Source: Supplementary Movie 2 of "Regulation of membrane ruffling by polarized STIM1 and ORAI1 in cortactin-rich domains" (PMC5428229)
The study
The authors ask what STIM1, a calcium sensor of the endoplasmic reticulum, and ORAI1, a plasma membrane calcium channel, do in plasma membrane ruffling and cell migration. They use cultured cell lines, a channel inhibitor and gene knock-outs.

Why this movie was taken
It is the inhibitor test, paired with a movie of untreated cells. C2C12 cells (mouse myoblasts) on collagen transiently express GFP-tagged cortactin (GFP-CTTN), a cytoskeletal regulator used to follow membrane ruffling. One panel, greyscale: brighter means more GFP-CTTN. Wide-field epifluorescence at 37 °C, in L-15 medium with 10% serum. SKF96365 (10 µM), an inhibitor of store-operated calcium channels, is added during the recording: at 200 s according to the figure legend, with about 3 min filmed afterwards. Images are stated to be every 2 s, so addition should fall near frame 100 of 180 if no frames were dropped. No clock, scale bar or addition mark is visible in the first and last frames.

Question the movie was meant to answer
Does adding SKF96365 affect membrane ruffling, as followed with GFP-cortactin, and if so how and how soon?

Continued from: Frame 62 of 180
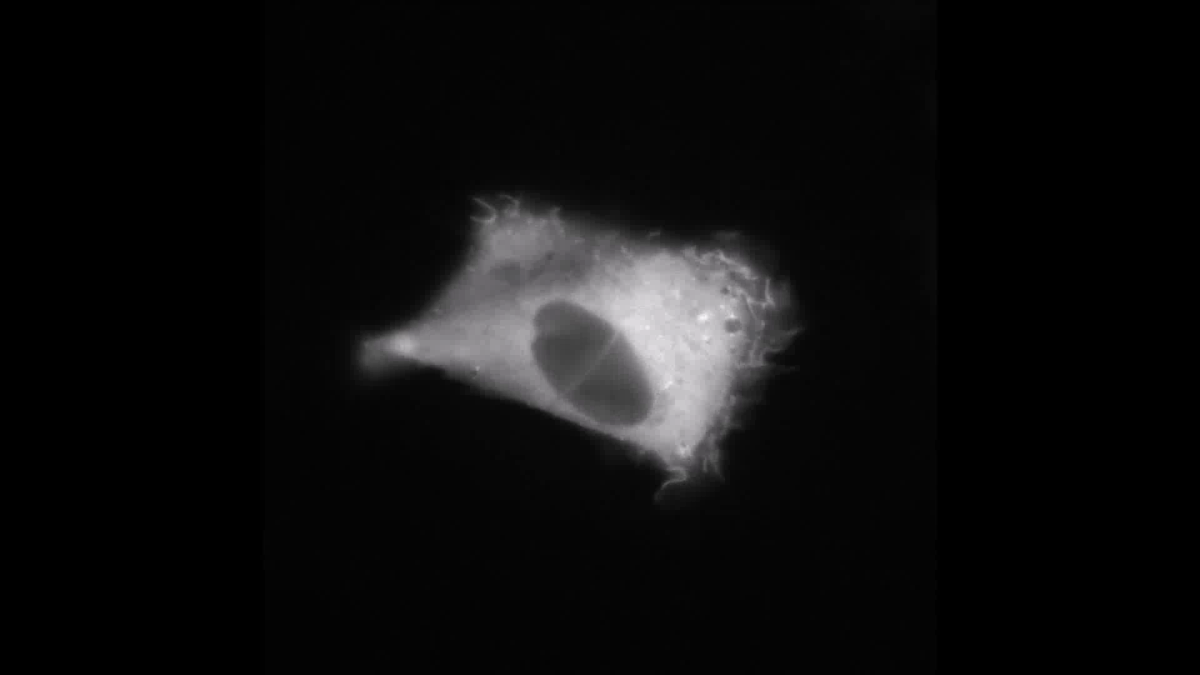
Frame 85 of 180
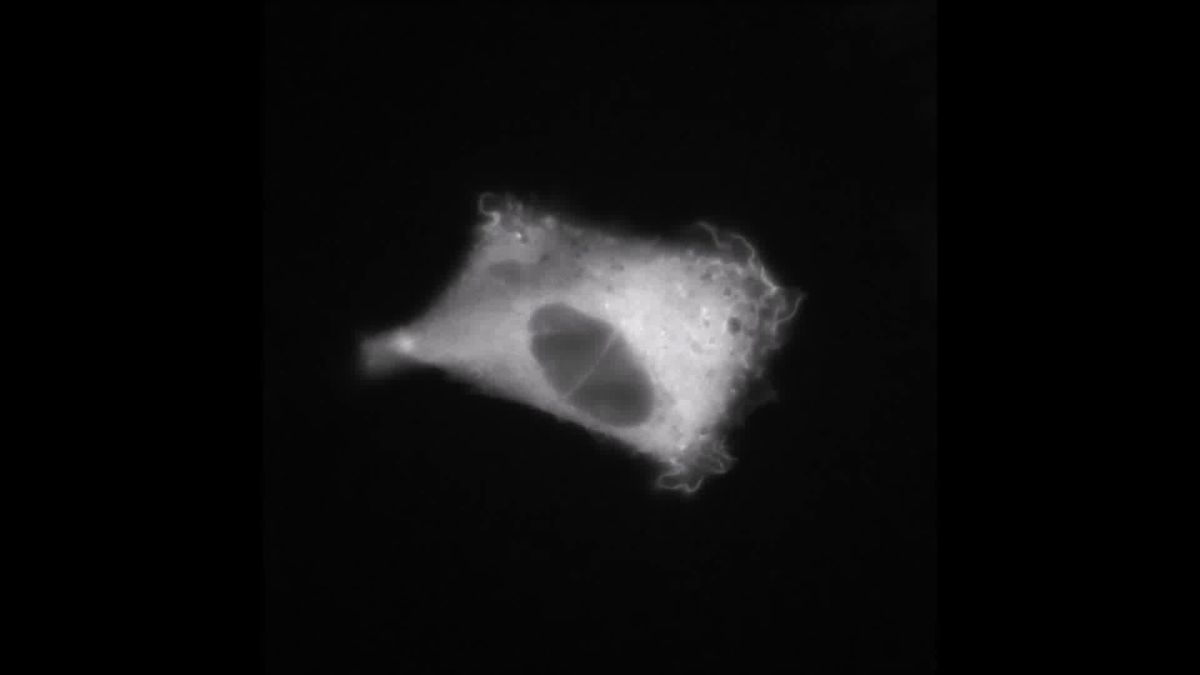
The untreated myoblast is ruffling vigorously, and over these 46 s, still about 30 s before the expected drug addition, it builds larger folds. At the upper front, one long, sinuous cortactin crest rises outside the old mesh within about 16 s, and the area of bright crest along the whole front grows by more than half. The crest then persists for 30 s or so while it bends and its outer end brightens where folds meet, so the sheet probably forms quickly and is then held by stabilised branched actin. The thin process at the lower corner develops into a broad looped crest, and the flank patch ends with a tall hook. The nucleus and tail barely move, so this protrusion still does not become migration.

The focal plane also changes in the first 6 s: the nuclear crease and the tail-neck spot sharpen as the new crest first becomes clear. Focus alone is an unlikely explanation, because a similar plane around frames 49–57 showed no such crest, and it goes on growing and bending for many frames afterwards.

Several small dark vesicles also become visible behind the upper front, possibly macropinosomes brought into focus, though I see no ruffle close into one. The older vesicle shrinks slightly and becomes less round late on.

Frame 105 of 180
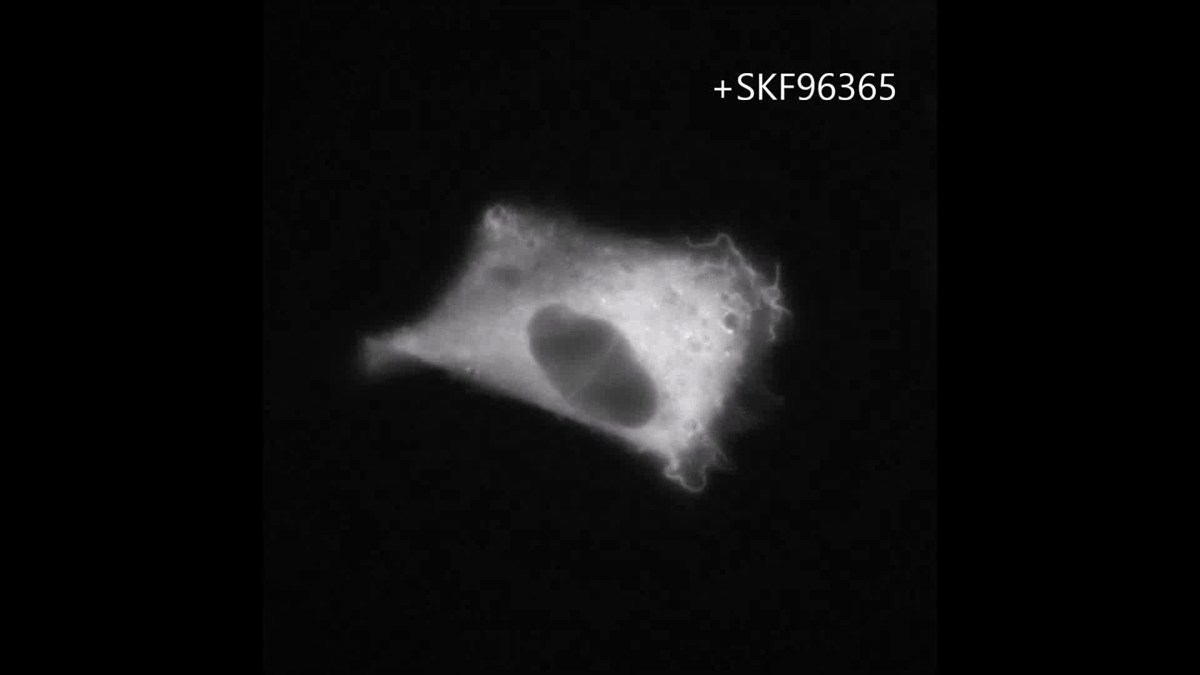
The myoblast is still ruffling when SKF96365 is marked as added, at frame 105 (208 s), so the cortactin crests are still in place at the mark; if the drug went in at 200 s as stated, they have had only about 8 s of exposure. The larger change comes earlier. Until frame 93 the long upper crest smooths into a broad, angled arc. Then, in a single 2 s step to frame 94, it lies closer to the cell body, the sheet beside it draws in, the lower-corner loop shrinks, and the flank hook becomes a compact ring.

A step this large at three separate sites is the biggest of the baseline. Ruffles may have folded back together, but a gap in recording or a disturbance during handling is also possible, and focus shifted too, since the nuclear crease, the tail neck and small vesicles sharpen at once. I would not credit the drug. The front then makes new spiky folds by frames 98–102, so branched actin is probably still assembling there.

The cell outline, steady until then, draws in by about 3–4% from frame 96 to 105. This begins at or just before the stated addition, so it could reflect the loss of spread sheets or handling.

The flank ring could be a closing macropinocytic cup, though uptake is not shown. The older vesicle persists, its rim clearer at the end, when the crease again blurs.

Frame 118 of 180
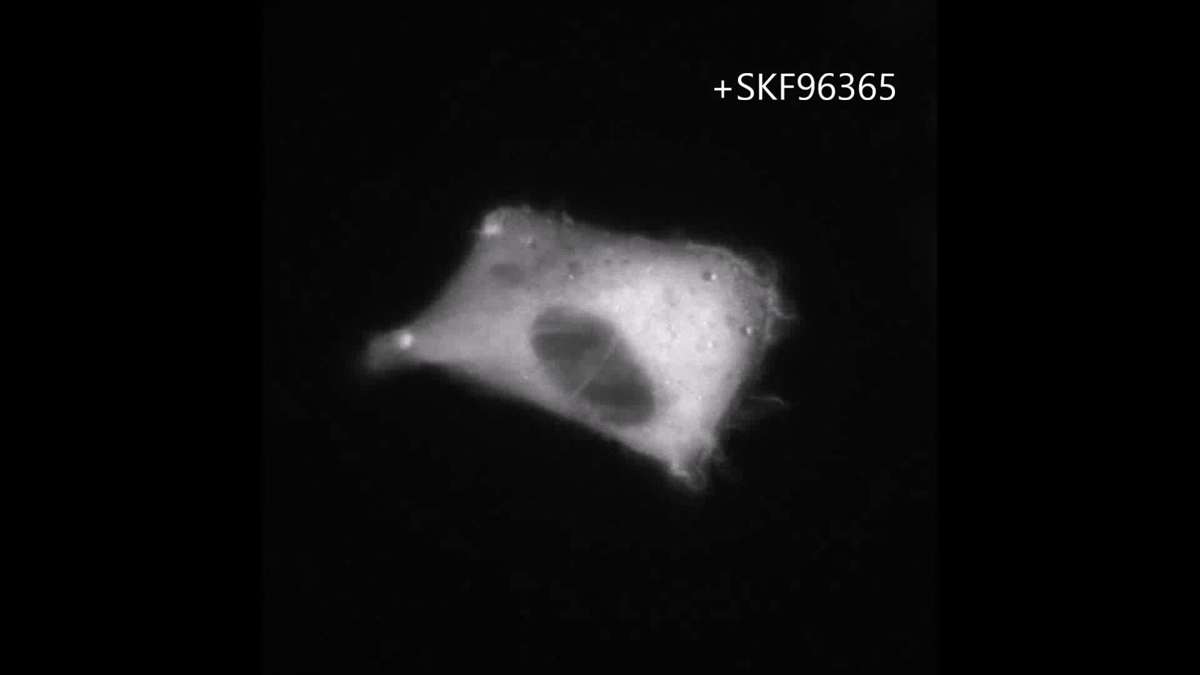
The myoblast's ruffles begin to subside during its first half minute or so in SKF96365, which is the direction expected if they need calcium entry, but the evidence is not yet clean. For about 12 s the spiky cortactin crests at the upper front and the lower-corner loop stay much as they were. Then, in one 2 s step, the nuclear crease sharpens, a second nuclear line and the tail-neck spot come back into view, and the crests look fainter, so the focal plane has moved toward that of frames 49–57, perhaps from handling.

Over the last 8 s or so the plane drifts only a little further in the same direction, yet the upper crest settles into a smoother arc along the margin and the lower-corner loop shrinks to a stub. The area of bright crest ends at about 55–60% of its value just before the mark. Some loss of branched-actin folds is therefore probably real, although the cell drew its folds in similarly before the drug. Ruffling has not stopped: fine folds and a short outward spike remain at the upper front, and a thin fibre, perhaps left on the collagen, lies outside the lower front.

Cortactin looks bright at the tail neck and in the compact flank patch; both appear with the refocus, so recruitment is uncertain. The old vesicle fades out of the plane, while a smaller neighbour nearer the edge, with a bright punctum on it, stays sharp.

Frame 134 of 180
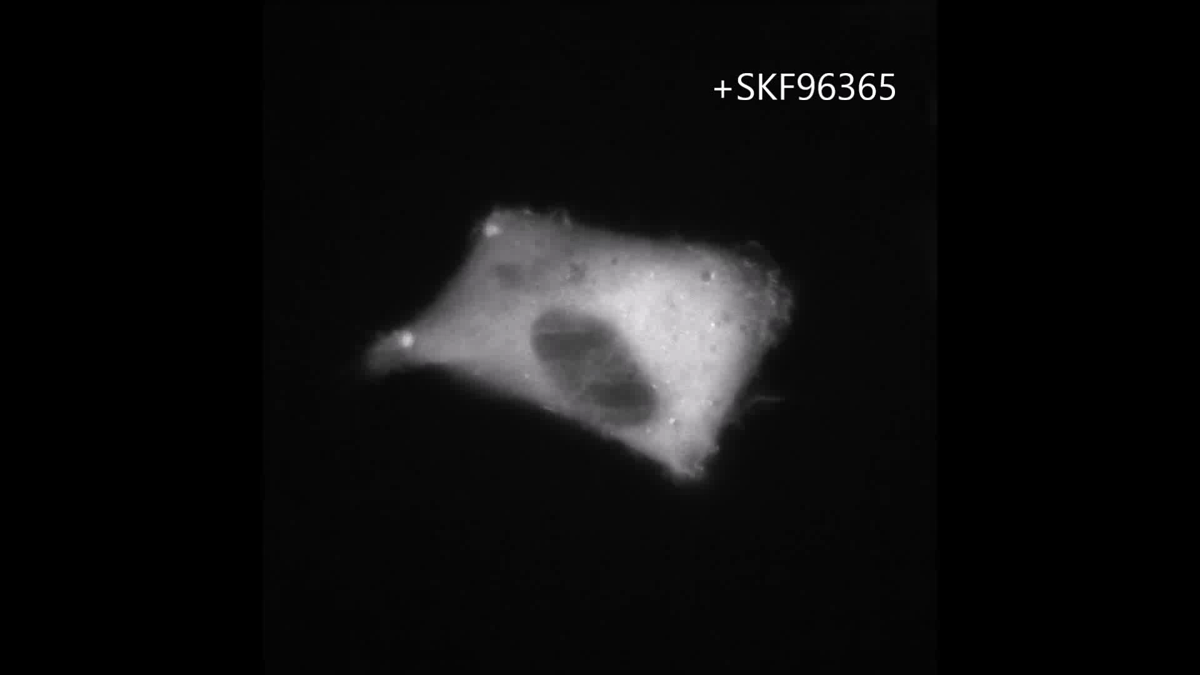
About 25–60 s into SKF96365, the myoblast still remodels its edge, but it now makes short, low folds instead of long ruffle crests. At the upper front, the smooth cortactin arc fades and breaks into small curls over the first 15 s or so, and the lower-corner stub shrinks further. Part of this is optical: the basal-looking puncta, the tail-neck spot and the flank spot all brighten as the plane moves lower, most of all near frame 131, when the nuclear crease is lost. Yet up to about frame 128 the neck spot is as bright as in the untreated cell around frames 49–57, when the front carried more than twice the area of bright crest. Subsiding ruffles are therefore probably real as well. Lower calcium entry could be weakening branched-actin assembly, although calcium is not measured and the drug has other targets.

The response is not uniform, since a small hooked fold rises on the side between the flank patch and the front. The outline ends about 2% smaller in area, with the nucleus nearly fixed; by itself this is too small to separate contraction from lost folds and focus. The bright spots at the flank and tail neck follow the focal plane, so they do not show cortactin recruitment, and no uptake is visible at the former ring.

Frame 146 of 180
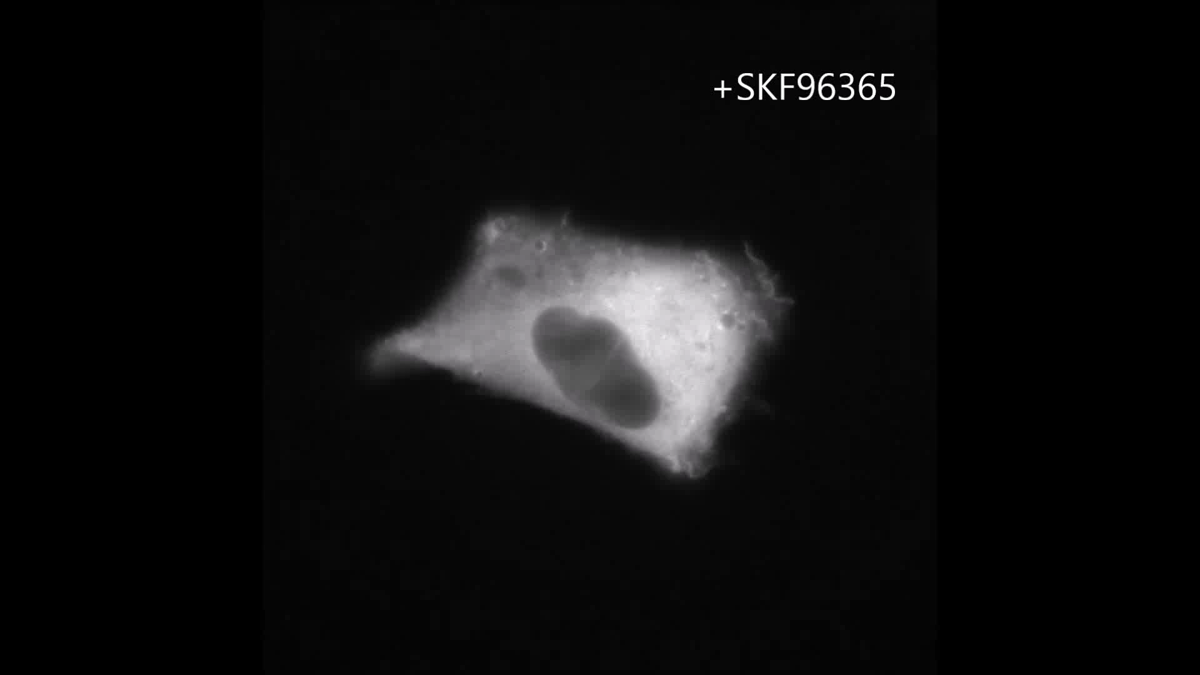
The myoblast still carries ruffles about 60–80 s into SKF96365, so the drug has not abolished them. Over the first 12 s or so, the small curls at the upper front give way to a thin, jagged cortactin crest along the outer edge. It persists to the end while bending, so some branched actin is probably still being assembled or maintained there. The area of bright crest nevertheless remains only about half of that before the mark, and the lower corner keeps only short, wavy folds.

The optical plane drifts at the same time: the nuclear crease sharpens then blurs, the nuclear notch becomes clear, and the basal-looking puncta and the tail-neck spot fade. The crest may therefore partly be coming into view, and the low point just before it may have been exaggerated by focus.

The whole outline draws in by about 3% in area, at the front, flank and tail, while the nucleus stays nearly in place. Slow contraction, or loss of thin spread sheets that protrusion no longer renews, would fit; force is not measured.

Dark, cortactin-rimmed vesicles sharpen near the flank and behind the front. They could be macropinosomes, but no ruffle is seen closing into them.

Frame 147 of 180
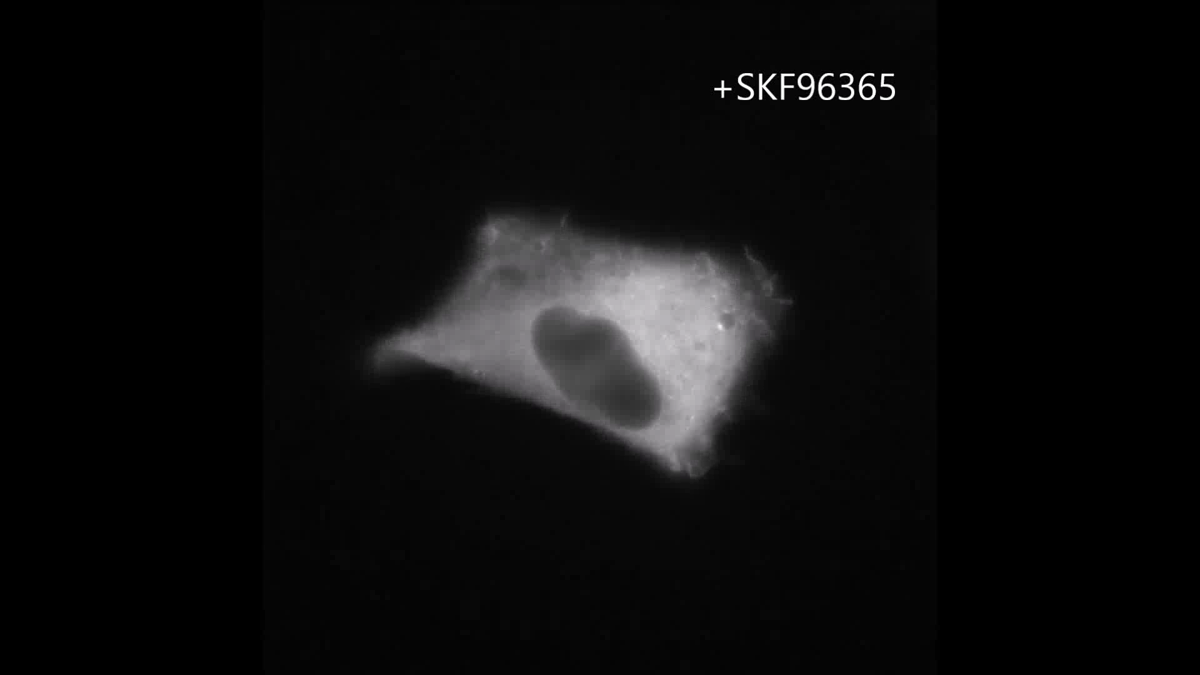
The myoblast keeps its ruffles at about 85 s in SKF96365, and these 2 s show no clear further drug response. The jagged cortactin crest at the upper front looks fainter and more broken, but it occupies the same place, and its outward spike and the short folds at the lower corner remain. GFP-CTTN dims across the whole cell body at once, while the nuclear crease nearly vanishes within an unchanged notched outline. Loss of cortactin or actin throughout the cell in 2 s is unlikely; a small focus shift, perhaps with weaker illumination, explains this better.

The flank vesicle's cortactin rim blurs in the same step, so it is not evidence of actin being shed. Behind the front, the dark vesicle persists and the punctum at its side becomes brighter despite the general dimming. Local actin assembly on an endosome is possible, but the punctum may simply have come into focus.

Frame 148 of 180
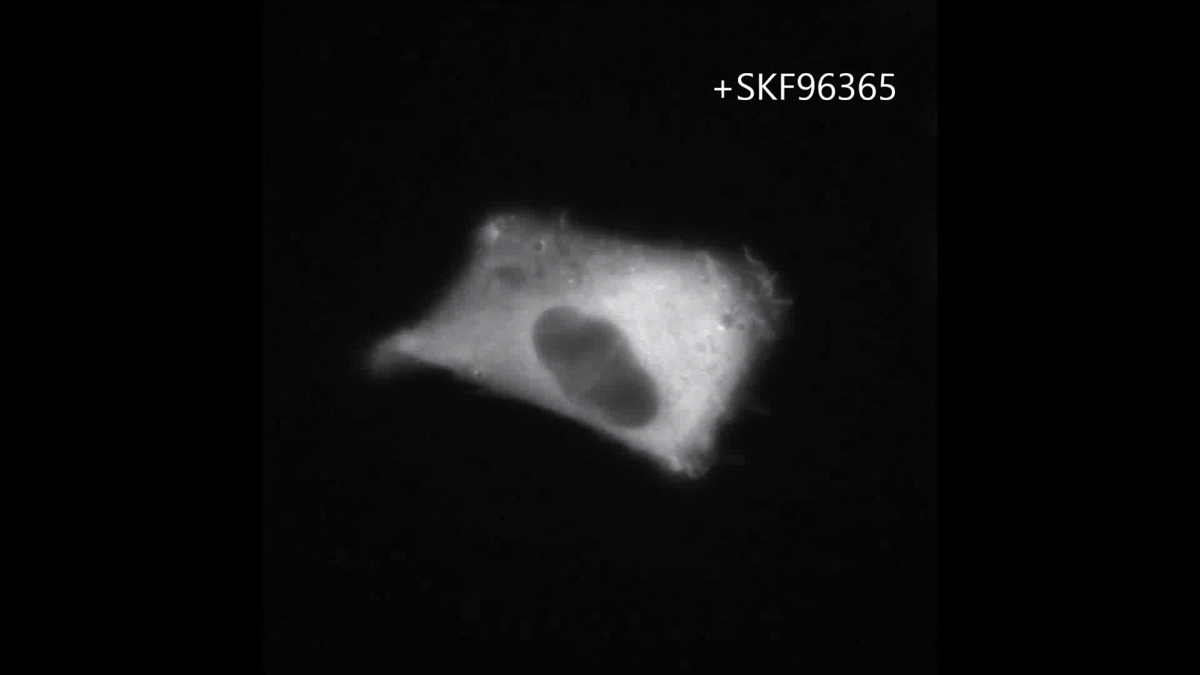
The myoblast keeps its ruffles at nearly 90 s in SKF96365, and these 2 s mostly undo the previous step. GFP-CTTN brightens again across the whole cell body, which cannot be protein returning so quickly, so the earlier dimming was optical or due to illumination and says nothing about the drug. The cortactin crest along the upper front becomes sharper and more continuous in the same place, with its outward spike intact. Its fainter, broken look was therefore not disassembly of branched actin.

The flank vesicle regains a crisp dark lumen and the tail neck brightens, while the nuclear crease stays faint, so this is probably a different plane rather than an exact return. The punctum beside the front vesicle stands out less, making my suggestion of local actin assembly there weaker. Faint streaks outside the lower front could be thin retraction fibres or filopodia, but the margin itself neither advances nor withdraws.

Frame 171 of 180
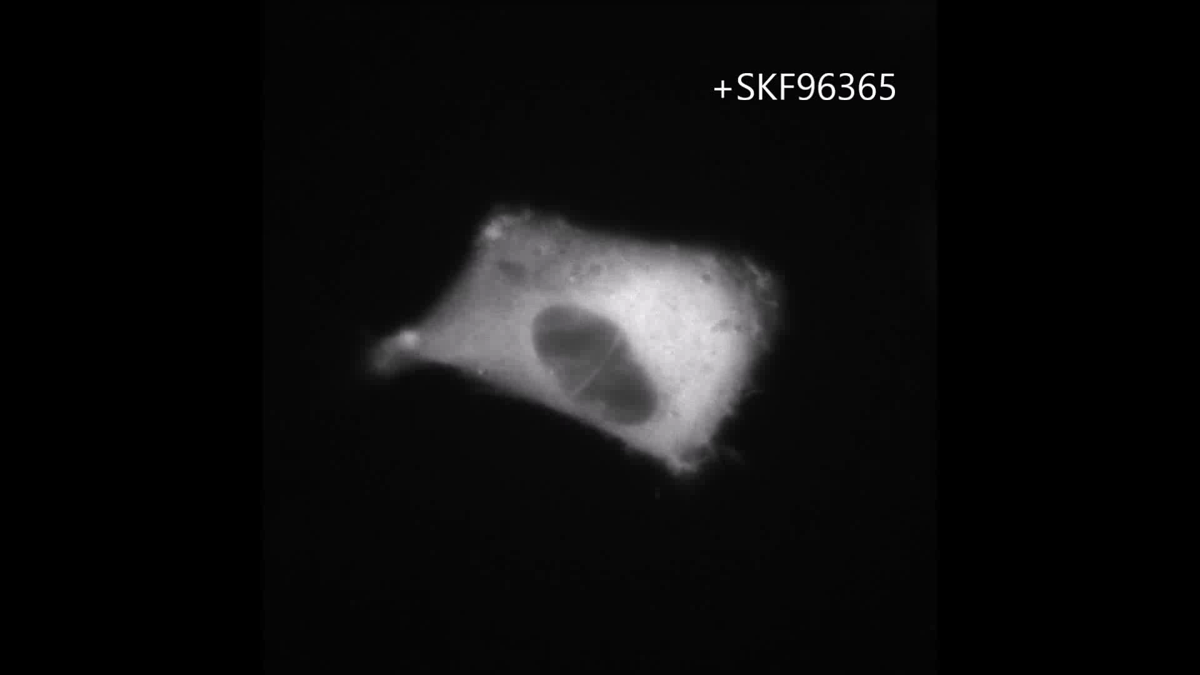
The myoblast keeps ruffling at roughly 85–130 s in SKF96365, but its upper-front folds become shorter and sit closer to the cell body. The outward spike fades within the first 16 s or so. In the next 2 s the plane jumps lower: the tail-neck and flank spots brighten, the old front vesicle drops out and the vesicle nearer the upper corner reappears, so these are focus effects. A curved cortactin crest stays visible through the jump and for about 20 s afterwards before ending as a short, bright fold, so branched actin probably still turns over but supports less protrusion. Between focus jumps, the front's pattern now changes about 40% less over 20 s than it did before the drug, so the folds are slower as well as smaller.

The nuclear crease is sharp over the last 16 s, as it was before the drug when the long sinuous crest and broad loop stood out, which makes defocus a weaker explanation for the smaller ruffles. Reduced calcium entry fits, though spontaneous fluctuation and off-target effects remain possible. The flank patch keeps small, spiky folds, and fine projections fringe the lower front.

The outline loses another 2–3% of its area and the tail tip creeps toward a nearly stationary nucleus. The cell is therefore slowly drawing in, and general contraction cannot be excluded as a reason for the lower ruffles.

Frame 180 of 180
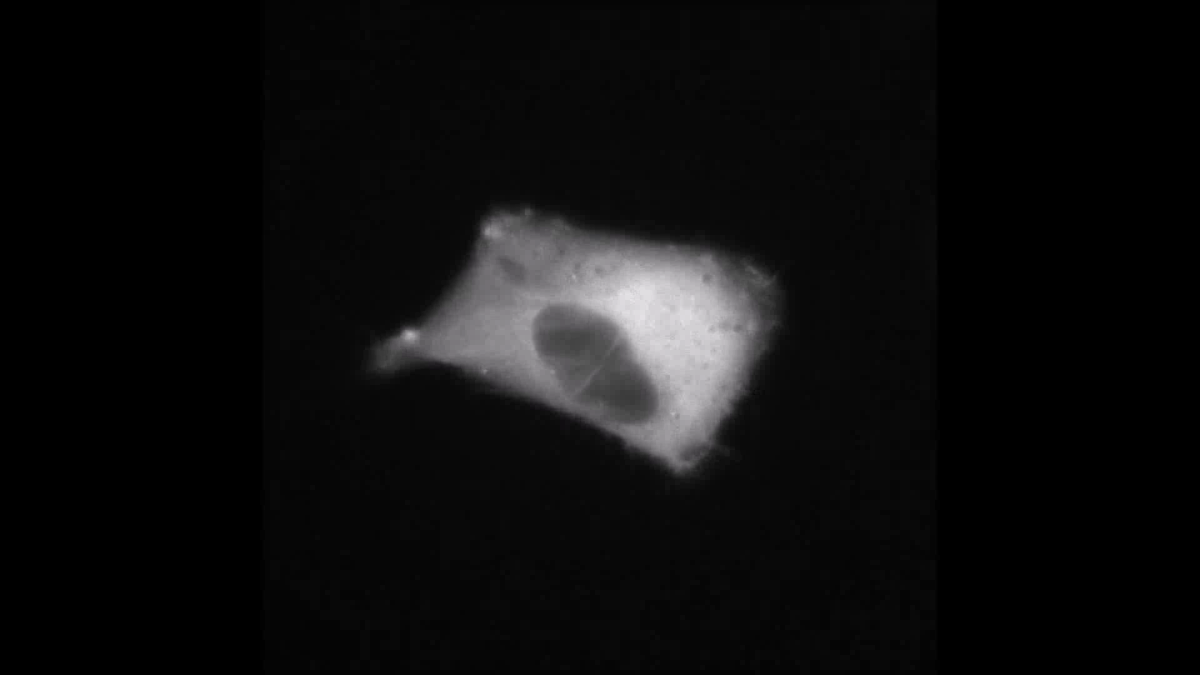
The myoblast ends the recording, about 2.5 min into SKF96365, with small, low ruffles that are still being remodelled. Over these 18 s the short, bright cortactin fold at the upper front thins and lies flatter, and its outer end draws out into a fine, pointed tip, so protrusion is not lost for good. The flank patch's spiky folds flatten somewhat, and the lower corner keeps only a small loop with a faint thread. The area of bright crest ends below half of that just before the mark. The nuclear crease stays sharp, so gross defocus is unlikely to explain the missing large crests.

Branched actin probably still turns over, but too little, or too locally, to raise broad sheets. Partial damping fits reduced calcium entry; complete arrest does not occur. One fluctuating, drifting cell cannot settle it, and without a calcium readout ORAI1 cannot be singled out from TRPCs.

The margin changes little within these 18 s, but the cell ends with an outline about 9% smaller in area than at the mark, with front, flank and tail all drawn toward a nearly fixed nucleus. The cell has thus retracted slightly instead of migrating, so smaller ruffles may partly reflect contraction or loss of spreading.

